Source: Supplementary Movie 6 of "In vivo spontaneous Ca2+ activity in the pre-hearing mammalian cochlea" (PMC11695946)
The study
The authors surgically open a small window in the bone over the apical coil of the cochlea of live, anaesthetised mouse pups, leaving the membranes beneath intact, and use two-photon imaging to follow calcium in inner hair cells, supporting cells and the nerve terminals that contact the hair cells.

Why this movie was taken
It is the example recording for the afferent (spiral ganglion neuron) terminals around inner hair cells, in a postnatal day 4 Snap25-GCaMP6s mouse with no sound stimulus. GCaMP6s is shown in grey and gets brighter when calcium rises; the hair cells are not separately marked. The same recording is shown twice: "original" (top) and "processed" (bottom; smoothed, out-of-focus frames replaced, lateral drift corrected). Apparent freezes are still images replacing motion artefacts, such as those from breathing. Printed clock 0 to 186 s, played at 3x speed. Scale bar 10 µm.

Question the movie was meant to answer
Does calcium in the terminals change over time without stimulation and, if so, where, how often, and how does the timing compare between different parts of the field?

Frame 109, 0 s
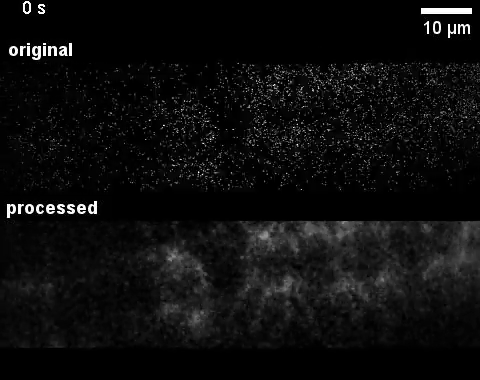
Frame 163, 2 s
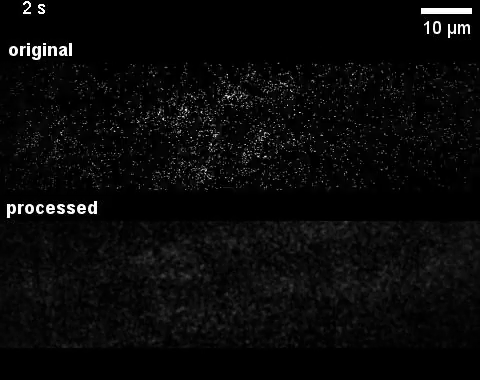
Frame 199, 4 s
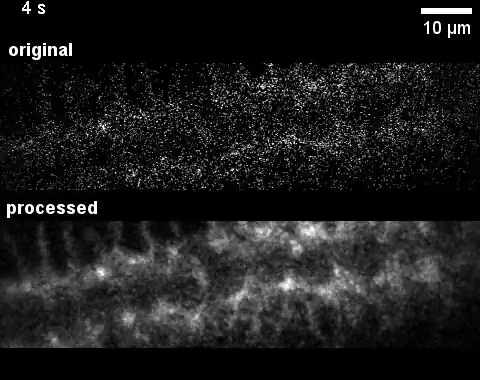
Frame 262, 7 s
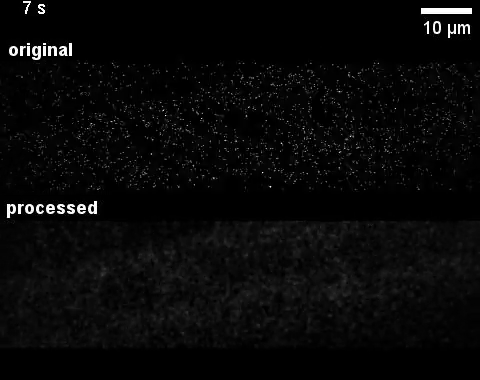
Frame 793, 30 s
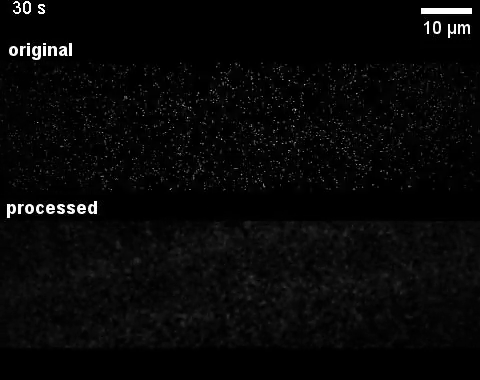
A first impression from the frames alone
Recruitment order flips from one broad event to the next, and each new event tends to lead from terminals the previous one skipped or reached last. Seen: at 0 s the opposite end and middle are active while the fine-process third is dark. At 2-4 s the next event starts around the previously silent gap, sweeps the fine-process end first and reaches the already used end last. At 102-103 s the fine-process end joins last. At 120 s it leads, and recruitment fails in the stretch that was early at 102 s. At 179 s it joins late again. The order therefore alternates, and in the two closely spaced pairs (about 2 s and 17 s apart) the second event favours the complement of the first. Inference: recently used tissue may be transiently refractory (supporting-cell ATP or calcium stores, potassium handling, hair cell inactivation, vesicle depletion), so recent history rather than a fixed pacemaker steers the next event. With five events, one truncated, alternation could be chance.

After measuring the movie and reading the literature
Nerve-terminal activity bursts start from varying places
In one newborn mouse cochlea, bursts of calcium activity along a row of hair-cell nerve endings spread in an order that reversed from burst to burst, but across four recordings there is no sign that each burst is steered by the one before.

What could not be tested comes first. Supporting cells are invisible in this movie, so what triggers each burst is inferred, and no recording here pairs terminals with supporting cells. The test the idea most needs, whether onset order runs opposite to the previous event, was run and came out against a general rule: 11 of 17 consecutive pairs in four recordings were negative, against 23 of 43 other pairs (p = 0.55).

What is seen is a real reversal in this recording. Terminals stay mostly quiet, then light up in five broad bursts, four with measurable order. In the uncorrected panel the fine-process end joined last by about 0.4-0.5 s at 102 s, led at 120 s, and was last by about 0.6 s at 178 s. At 2 s the middle led and the far end was last. Tissue shifts were much smaller than the distances involved. Each of the 3 transitions is negative, but only four events allow no better than p = 0.083.

The 'complement' claim is weaker. The first burst is already fading when the movie opens. The 2 s burst began in a middle stretch that had mostly just been active, while the silent end was only slightly raised. The 102 s burst reached the whole row, so nothing was skipped before 120 s. A cell that fired at 93, 98 and 100 s was among the first risers at 102 s.

Some evidence favours history. The other terminal recording is also negative, 2 of 2, though with events over a minute apart; the right end was weak in the 2 s burst; and Fig. 6b shows that cells dark at the start had fired about 6 s earlier. Against this, hair cell recordings gave 6 of 12, Movie 2 repeated the same order after 36 and 12 s, and supporting-cell activity returned to one place within about 6 s, larger the second time.

The simplest account is the authors': a supporting-cell wave excites nearby hair cells and activity runs along the row (Fig. 5; text). Waves at varying positions give varying orders. My rough speeds, 65-90 µm/s, fit their 61 ± 38 µm/s. They suggest efferent inhibition for skipped cells, untested here.

The paper plots who joins each event in this recording, but in what I read does not analyse order or history. Refractory steering is an established idea for retinal waves. What is left as new is small: reversals in one recording, and a weak test that does not support a history rule.

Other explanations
1. Recently used tissue is refractory and steers the next event (first reader). About 12% as a real, weak effect; below 5% as the main rule.
FOR: 5 of 5 consecutive transitions in the two terminal recordings are negative. The right end in the 2 s event is 0.42 of its later mean. In Fig. 6b the left cells dark at movie time 0 had fired about 6 s before (by eye). In Movie 7 the lead zone took no part in the previous event in 2 of 2 transitions, though 73-97 s apart (intervals from a check clock).
AGAINST: hair-cell recordings 6 of 12 negative. Movie 2's gaps of 36.0 and 11.7 s have rho 0.88 and 0.40, repeating one order; its 8.6 s gap, between neighbouring bursts, has 0.39. Suppression in the 2 s event does not follow earlier amplitude (rho -0.22, p 0.53). The cell at x 160-208 fired at 93, 98 and 100 s and was among the first risers at 102.3 s. Jaccard overlap is higher for consecutive than for all pairs in 3 of 4 movies. Supporting-cell activity recurred within one or two bins 3 times, 6.3 and 5.6 s apart, the second far larger (peaks 1.9, 11.0, 2.5). Supplementary Fig. 4 shows a run of cells firing twice within seconds (by eye).

2. Efferent inhibition silences stretches of hair cells (the authors' suggestion for skipped cells). About 10% as a contributor to the failed stretch at 120 s; untested here.

3. Motion or substituted frames create the reversals. About 3%: the reversals are in the original panel and exceed the shifts. Substitution does change the apparent start of the 2 s event in the processed panel.

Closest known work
Nearest opened: PMC11695946 (source). Same recording and participation pattern, local wave trigger, fast spread, skipped cells. Left as new: only the measured reversal of onset order in 4 events of one recording, and a largely negative test of history dependence.
PMC2098868 (opened, passages): retinal-wave model in which recent activity sets refractoriness and so shifting start points and borders; same idea, other tissue, no cochlear data.
PMC13237392 (opened, keyword pass only): 2026 review of cochlear spontaneous calcium; my search words hit only the reference list.
PMC4256014 (abstract only): refractory mosaic in retinal waves.
PMC6077211 (abstract only): hair cell transients coupled and uncoupled to supporting-cell waves ex vivo.
PMC7015667 (abstract only): P2RY1 signalling and potassium redistribution, a possible history mechanism.

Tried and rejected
- Motion or frame substitution as source of the reversals: rejected.
- Onset-rank test proposed by the first reader: run in 4 recordings with unrecruited bins ranked last; main p 0.083, Movie 7 p 0.33, Movie 2 p 0.80, Movie 1 p 0.92, pooled 0.55.
- Start-site distance under order shuffle: p 0.17, 0.33, 0.18, 0.92. Jaccard consecutive v all pairs: 0.71 v 0.69, 0.33 v 0.44, 0.41 v 0.33, 0.56 v 0.37.
- First-event amplitude v second-event onset: rho 0.52, p 0.13, in the direction of the history idea but strips are not independent; v second-event suppression -0.22.
- Earlier ten-strip correlations (-0.14, -0.59, -0.73) agree in sign, but ranked noise in unrecruited strips, so a check replaces them.
- Limits: event windows chosen by eye; adjacent bins are not independent; Movie 2 bursts at bins 414-434 merged in a check and split in a check. Fig. 6b could not be digitised (no file in sandbox).

